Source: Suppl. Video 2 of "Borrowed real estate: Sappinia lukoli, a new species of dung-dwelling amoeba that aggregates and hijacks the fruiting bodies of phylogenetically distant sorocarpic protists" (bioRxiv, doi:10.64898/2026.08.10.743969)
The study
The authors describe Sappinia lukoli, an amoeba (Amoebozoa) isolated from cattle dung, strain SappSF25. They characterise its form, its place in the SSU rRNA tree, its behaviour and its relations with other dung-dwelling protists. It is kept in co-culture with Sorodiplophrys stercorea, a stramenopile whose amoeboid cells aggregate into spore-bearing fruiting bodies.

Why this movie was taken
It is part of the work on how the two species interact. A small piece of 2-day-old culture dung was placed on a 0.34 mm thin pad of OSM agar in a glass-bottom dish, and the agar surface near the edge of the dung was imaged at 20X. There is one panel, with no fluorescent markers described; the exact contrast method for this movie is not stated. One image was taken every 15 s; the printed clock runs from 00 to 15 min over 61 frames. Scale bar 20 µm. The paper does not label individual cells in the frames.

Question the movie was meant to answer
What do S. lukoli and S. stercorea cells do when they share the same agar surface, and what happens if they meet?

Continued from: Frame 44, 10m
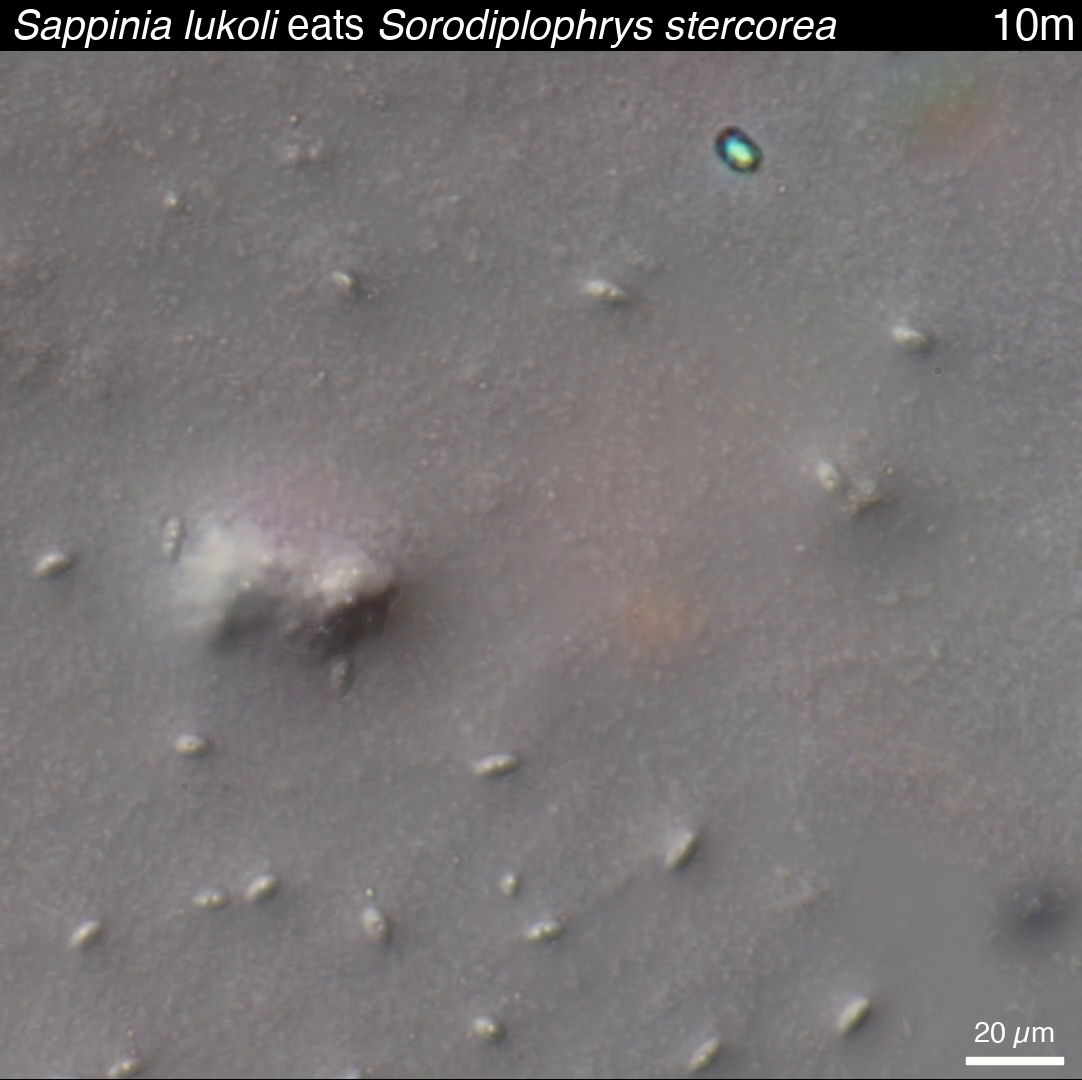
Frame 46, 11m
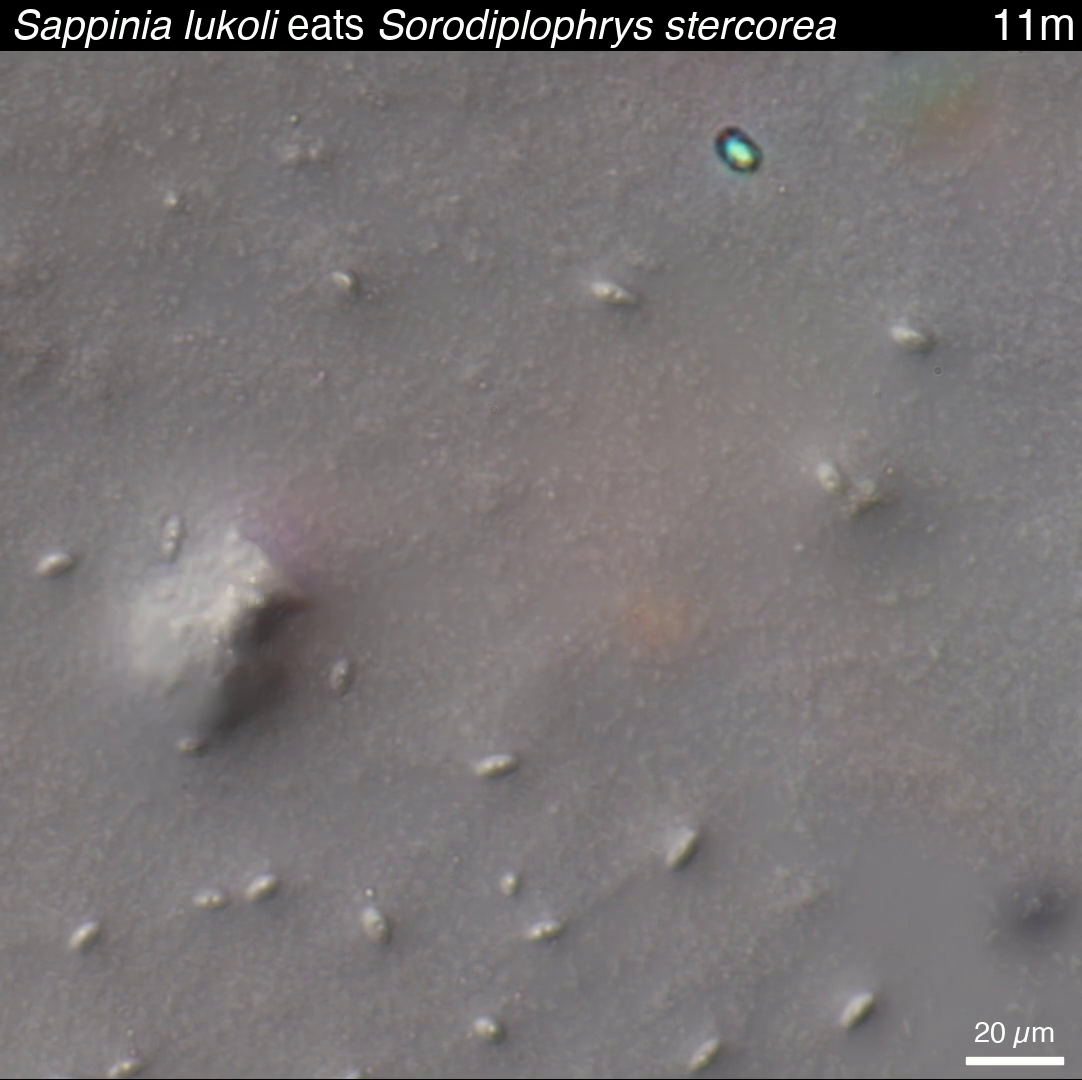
The amoeba turns away from its fourth presumed *S. stercorea* without engulfing it and drives a new lobe to a fifth. In the first 15 seconds a rounded lobe swells about 10 µm from the flank. It then slows, narrows to a point and gains another 4-5 µm to touch the prey, whose outline is now partly hidden. Actin assembly has probably moved to this lobe, fed by contraction of the rear, which draws in about 18 µm in all and faster in the second 15 seconds. The tapering could be short-range sensing or early cup formation, but similar contacts have failed and no cup is visible yet.

The third prey, unmoved and nearly 10 µm clear, is still somewhat dull but is recovering: its contrast rises from about two thirds to four fifths of its usual value as the amoeba draws away. That fits an effect of the amoeba's nearness, such as a liquid film drawn up around it or optical shading, better than injury. A pale round compartment, roughly 4-5 µm across, appears briefly in the granular rear. It could be a food vacuole holding the second prey or a contractile vacuole, and it cannot be followed.

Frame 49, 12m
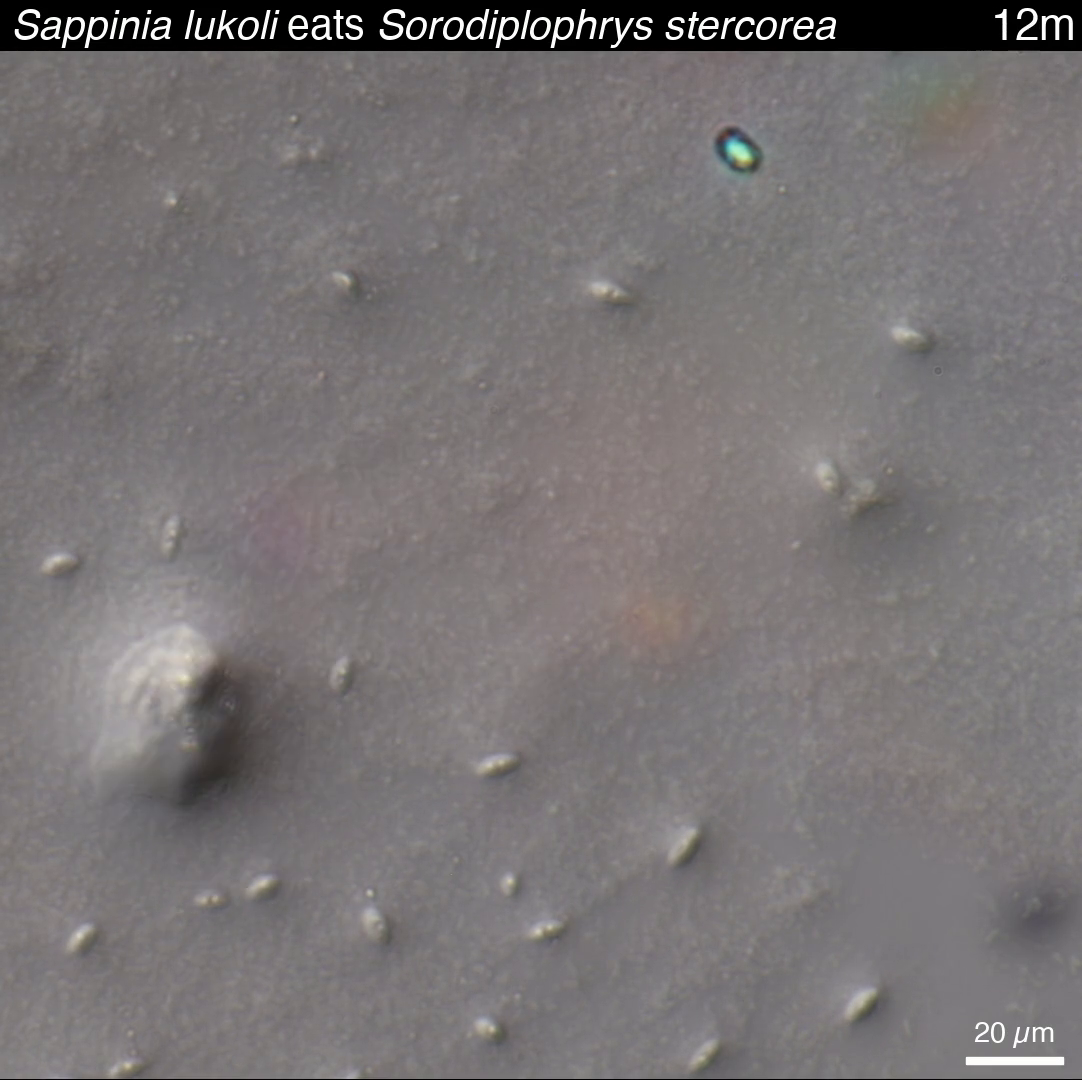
The amoeba surrounds and then covers its fifth presumed *S. stercorea*, making this probably its second capture, though ingestion is not yet confirmed. The pointed front first broadens into two lobes flanking the prey, which sits in the notch between them. Within the next 15 seconds the lobes merge beyond it, and the margin ends about 12 µm past where contact was made. Such paired lobes fit a phagocytic cup, with actin assembling around the prey's edges. Crawling over the prey could look similar.

A small refractile spot, probably the prey's inclusions, remains almost exactly where the prey lay, so it has not yet been carried off. The rear draws in about 20 µm, quickly at first and then slowly, compacting the cell into a dome, as in the second capture.

The third and fourth prey are left behind intact. The third regains nearly all of its usual refractile contrast as the amoeba moves off, and the fourth, which dimmed only slightly, brightens back too. Recovery within a minute or so favours a liquid film around the amoeba or its shading over a change in the prey's own surface.

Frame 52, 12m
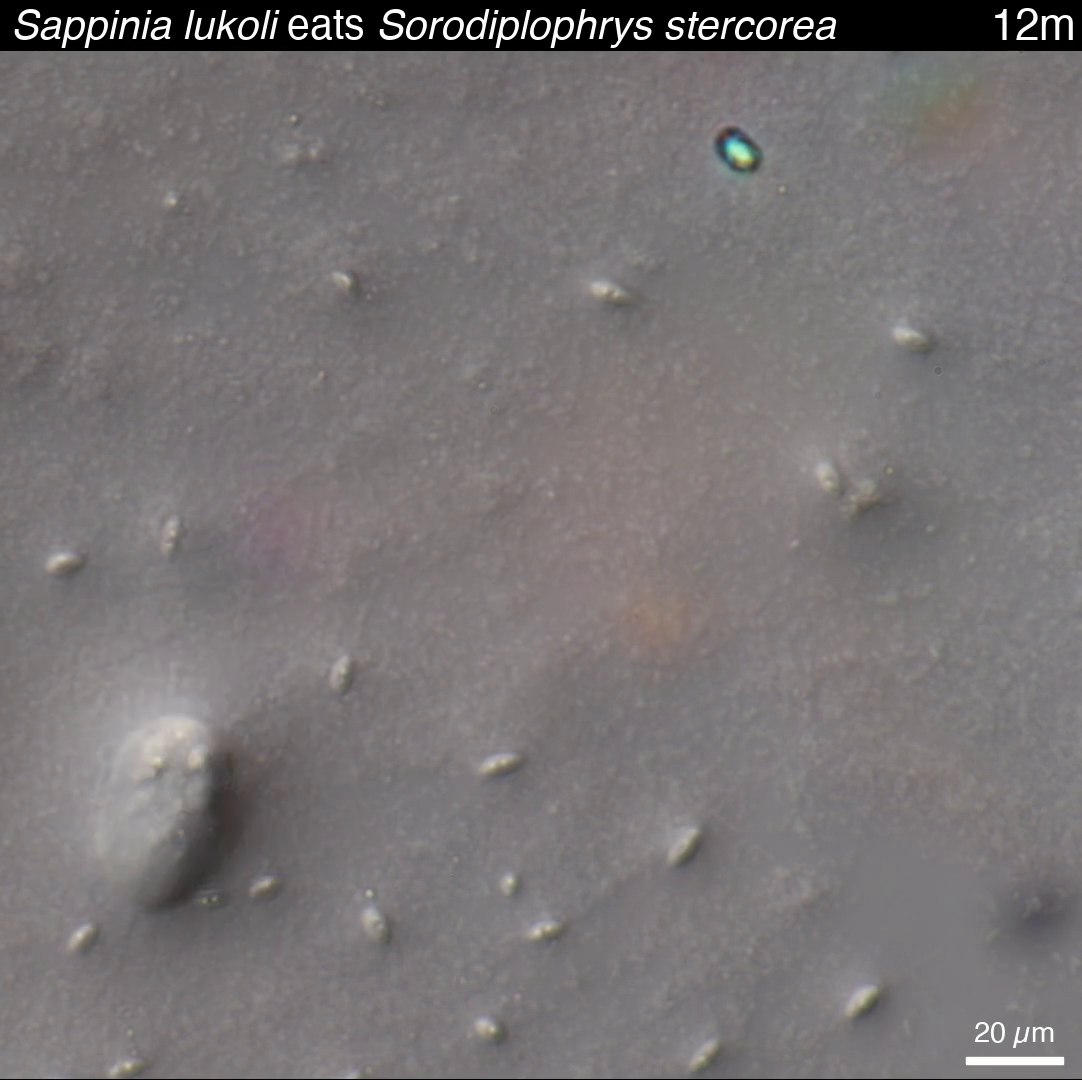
The amoeba resumes crawling after covering its fifth presumed *S. stercorea*, and its front reaches the edge of a sixth. A side lobe first extends roughly 10 µm and is withdrawn within 15 seconds as a narrower projection forms toward this prey. That projection then broadens into the main front, which gains another 10 µm or so. The granular rear follows with increasing speed, moving nearly 20 µm in all, probably because contraction builds once actin assembly settles at one site.

The fifth prey's fate is still open: its former position remains just inside the rear, so bare agar there cannot yet confirm ingestion. Bright spots persist in the rear, but none can be securely assigned to the prey.

The sixth prey stays still at the amoeba's margin, with no visible cup. It begins to dim while the front is still nearly 10 µm away and falls to about 70% of its usual contrast on arrival, so its two inclusions, visible all along, stand out in a fainter outline. Its untouched neighbour dims by about a tenth. Dimming before and without contact points to a liquid film drawn up around the amoeba, or to its shading, rather than injury by touch. The third and fourth prey now look as refractile as before they were approached.

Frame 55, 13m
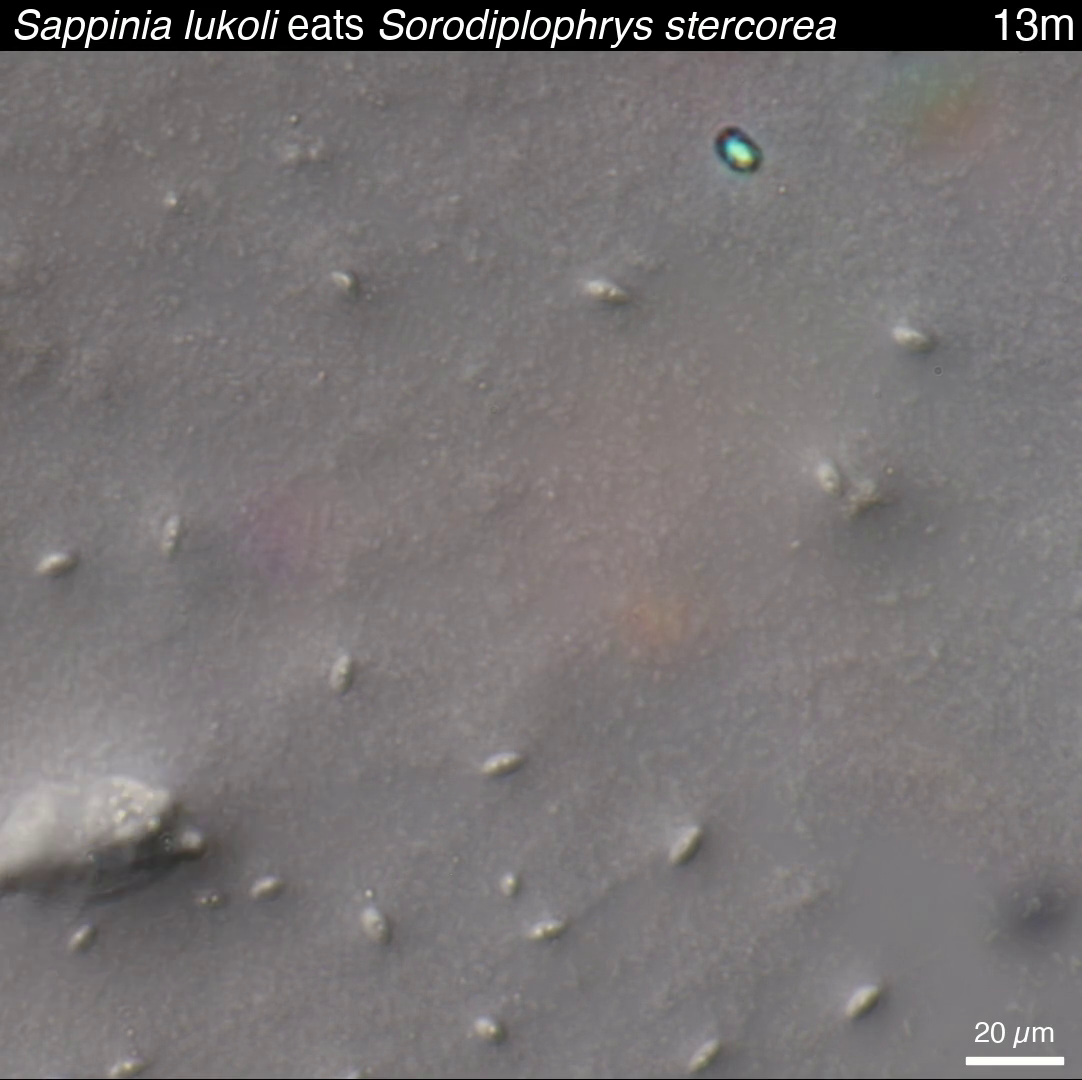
The amoeba abandons its sixth presumed *S. stercorea*, probes a seventh, then swings roughly a right angle away, capturing neither. A pointed front lobe first narrows toward the seventh cell while a competing lobe swells on the flank. The flank lobe gains about 5 µm in 15 seconds and 12 µm in the next, then passes out of view as the pointed lobe, its tip by now at the prey's edge, withdraws. Probably actin assembly shifted to the flank, so nearness to prey does not reliably fix the steering.

The rear moves up about 12 µm, and the agar it uncovers holds no spindle cell. This favours ingestion of the fifth prey, though a small knob now trailing from the rear could be prey stuck outside as well as a retracting tail (uroid).

The sixth cell stays put and is dimmest early in this interval, little more than distinct inclusions in a faint outline. It begins to recover in the last 15 seconds as the amoeba's margin draws away. Its untouched neighbour dims by nearly a fifth at the same time, so a liquid film or shading around the amoeba fits better than an effect of contact.

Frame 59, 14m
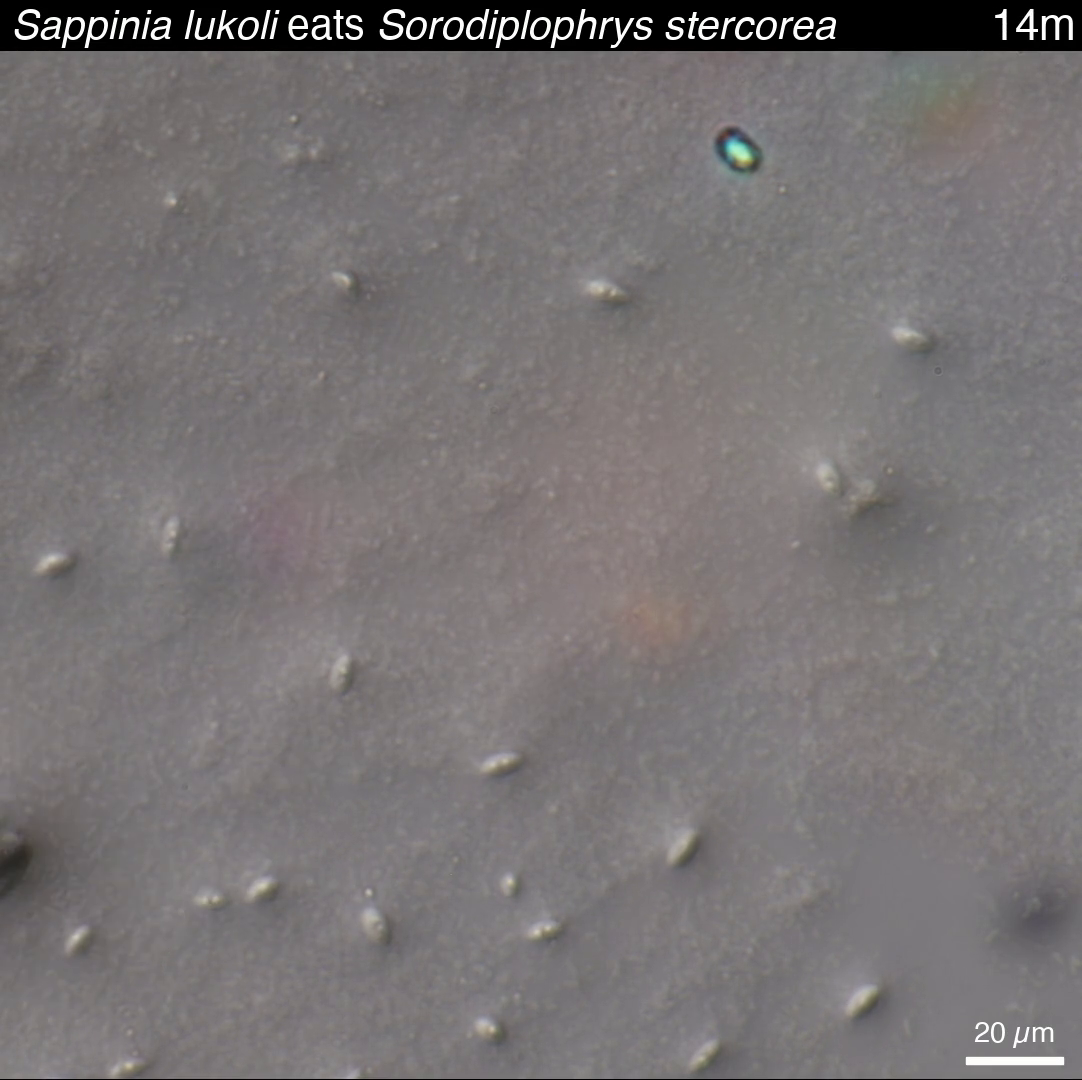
The amoeba crawls almost out of view after probably ingesting two of the seven presumed *S. stercorea* it reached. Its rear retreats steadily, about 9 µm every 15 seconds and roughly 35 µm in all, which suggests contraction keeping pace with one settled front, although that front is now hidden. A lobe briefly spreads on the side toward the seventh prey without taking it in, and that cell shifts only about 1 µm.

The small knob merges into the rear within 15 seconds and leaves nothing behind. This fits a retracting uroid better than prey stuck outside, and the bare agar strengthens the case that the fifth prey was ingested, though no food vacuole is resolved.

The sixth prey regains its full refractile contrast within about 30 seconds as the amoeba withdraws, and its untouched neighbour brightens with it. A local liquid film drawn up around the amoeba, or its shading, fits this better than injury; longer survival after contact remains untested.

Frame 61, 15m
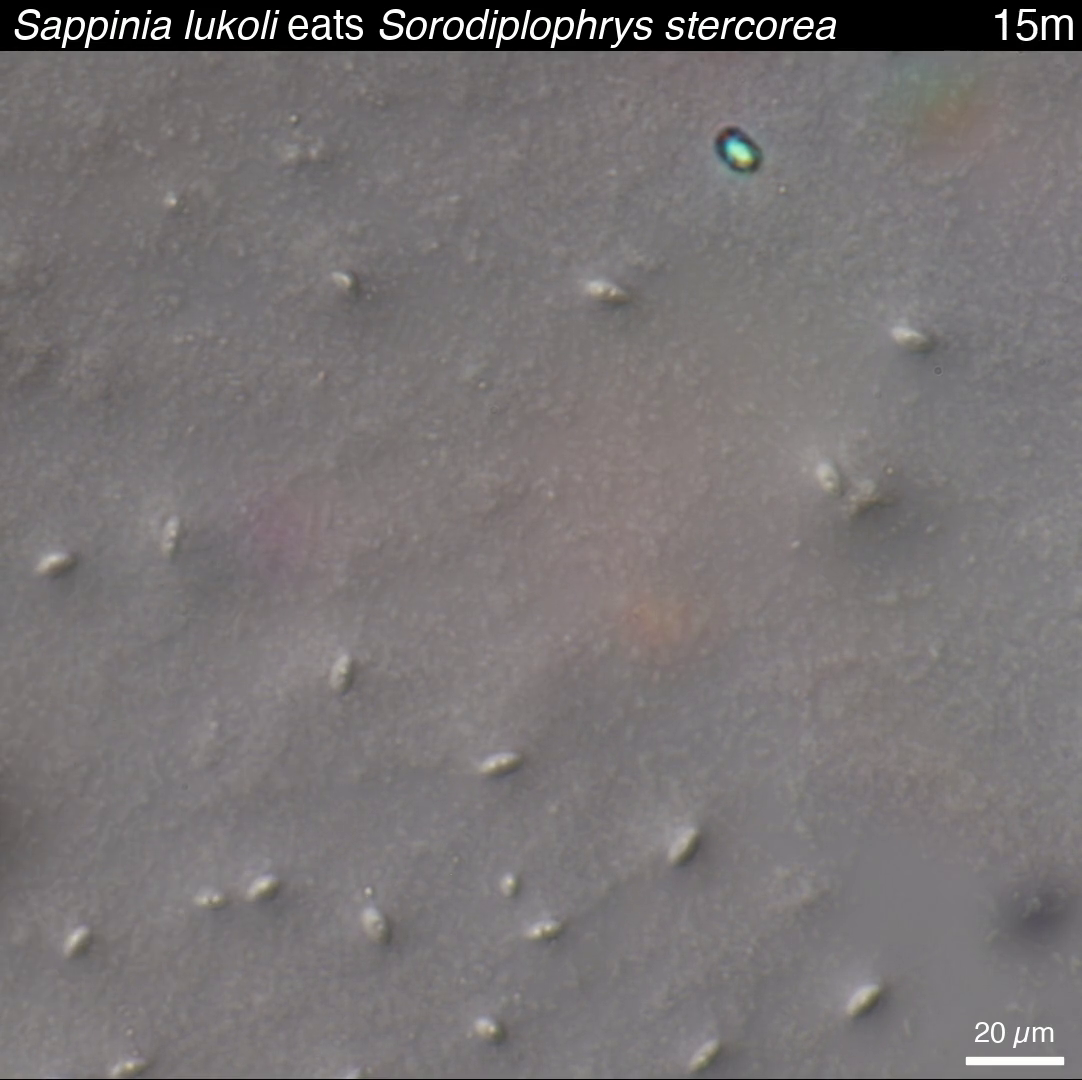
The amoeba finishes leaving, and the surviving presumed *S. stercorea* carry on undisturbed. The last sliver of its rear disappears within the first 15 seconds. A shaded patch remains where it left and weakens by the end. This fits a liquid film drawn up around the tall cell and moving with it, although optical shading from the cell just out of view would look similar.

The agar uncovered last holds no dropped spindle cell, which still favours ingestion of the second and fifth prey; digestion cannot be followed.

The remaining spindle cells shift less than about 1 µm and keep their outlines, with no rush outward, gathering or visible lysis. Overall, the movie supports predation by *Sappinia* that often fails after contact, with little sign that its prey flee. Whether touched survivors are unharmed needs longer observation.

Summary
A presumed *Sappinia lukoli* grazes across a lawn of scattered, presumed *Sorodiplophrys stercorea*, capturing some of the cells it touches. It crawls by repeatedly growing and abandoning smooth lobes while a granular rear draws in behind, probably through actin assembly in front and contraction at the back. It first passes a small unidentified object, which stays uneaten. It touches the first clear spindle cell at 04m and leaves it at 05m. It reaches a second at 05m, starts to pass it at 06m, then wraps it at 07m and closes over it at 08m. It covers another, the fifth it reached, at about 12m. Both places are bare agar at 15m, so both cells were probably ingested, although no sealed food vacuole was resolved. The third, fourth, sixth and seventh cells are met at their edges or briefly overlapped between 10m and 13m and remain outside. The amoeba leaves view just before 15m. The spindle cells stay solitary, either still or gliding slowly along their long axes.

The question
The movie answers this partly. When the two species share agar, the amoeba moves fast and changes direction often, while the spindle cells move little and do not aggregate. A meeting can end in capture: wrapping at 07m–08m and covering at 11m–12m are followed by bare agar where those cells had been, best seen by comparing 05m with 11m and 11m with 15m. More often the cell is left behind: two probable ingestions from seven spindle cells reached, some of them met only at the edge. No clear flight follows contact. Steering toward prey could be sensing or chance. Membrane closure, digestion and long-term survival are not shown, and one amoeba cannot give a capture rate.

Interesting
1. Spindle cells dim near the amoeba, then recover within a minute or two. The third falls to just under 60% of its usual contrast at 10m and regains about 95% by 12m; the sixth falls to about 65% at 13m and recovers fully by 14m. The sixth starts to dim before it is touched, and its untouched neighbour also dims by nearly a fifth. This argues against contact injury; a liquid film drawn up around the amoeba, or its shading, fits better (fairly sure it is not caused by touch alone, unsure which). Interferometry and a viability dye could separate these.

2. Some spindle cells reverse along their axis. The first cell touched shifts about 10 µm by 05m, some 6 µm of it before contact, then returns about 6 µm by 07m; an untouched cell reverses by about 8 µm. So neither the outward shift nor the return needs the amoeba, though a push could add to the first. This may be gliding on threads anchored at both poles (reversal fairly sure, mechanism a guess). High-resolution imaging with actin inhibitors, with and without amoebae, would test it.

3. Contact often fails to become capture, and the second cell was wrapped only after being partly passed. In both probable captures the prey ended up between lobes of the amoeba. Capture may need firm adhesion or lobes on both sides (low confidence). Models of phagocytosis predict cups that either complete or stall near half-engulfment (PMC2991294), but no stalled cup was resolved here. Many tracked encounters, with labelled actin and prey membrane, could test this.

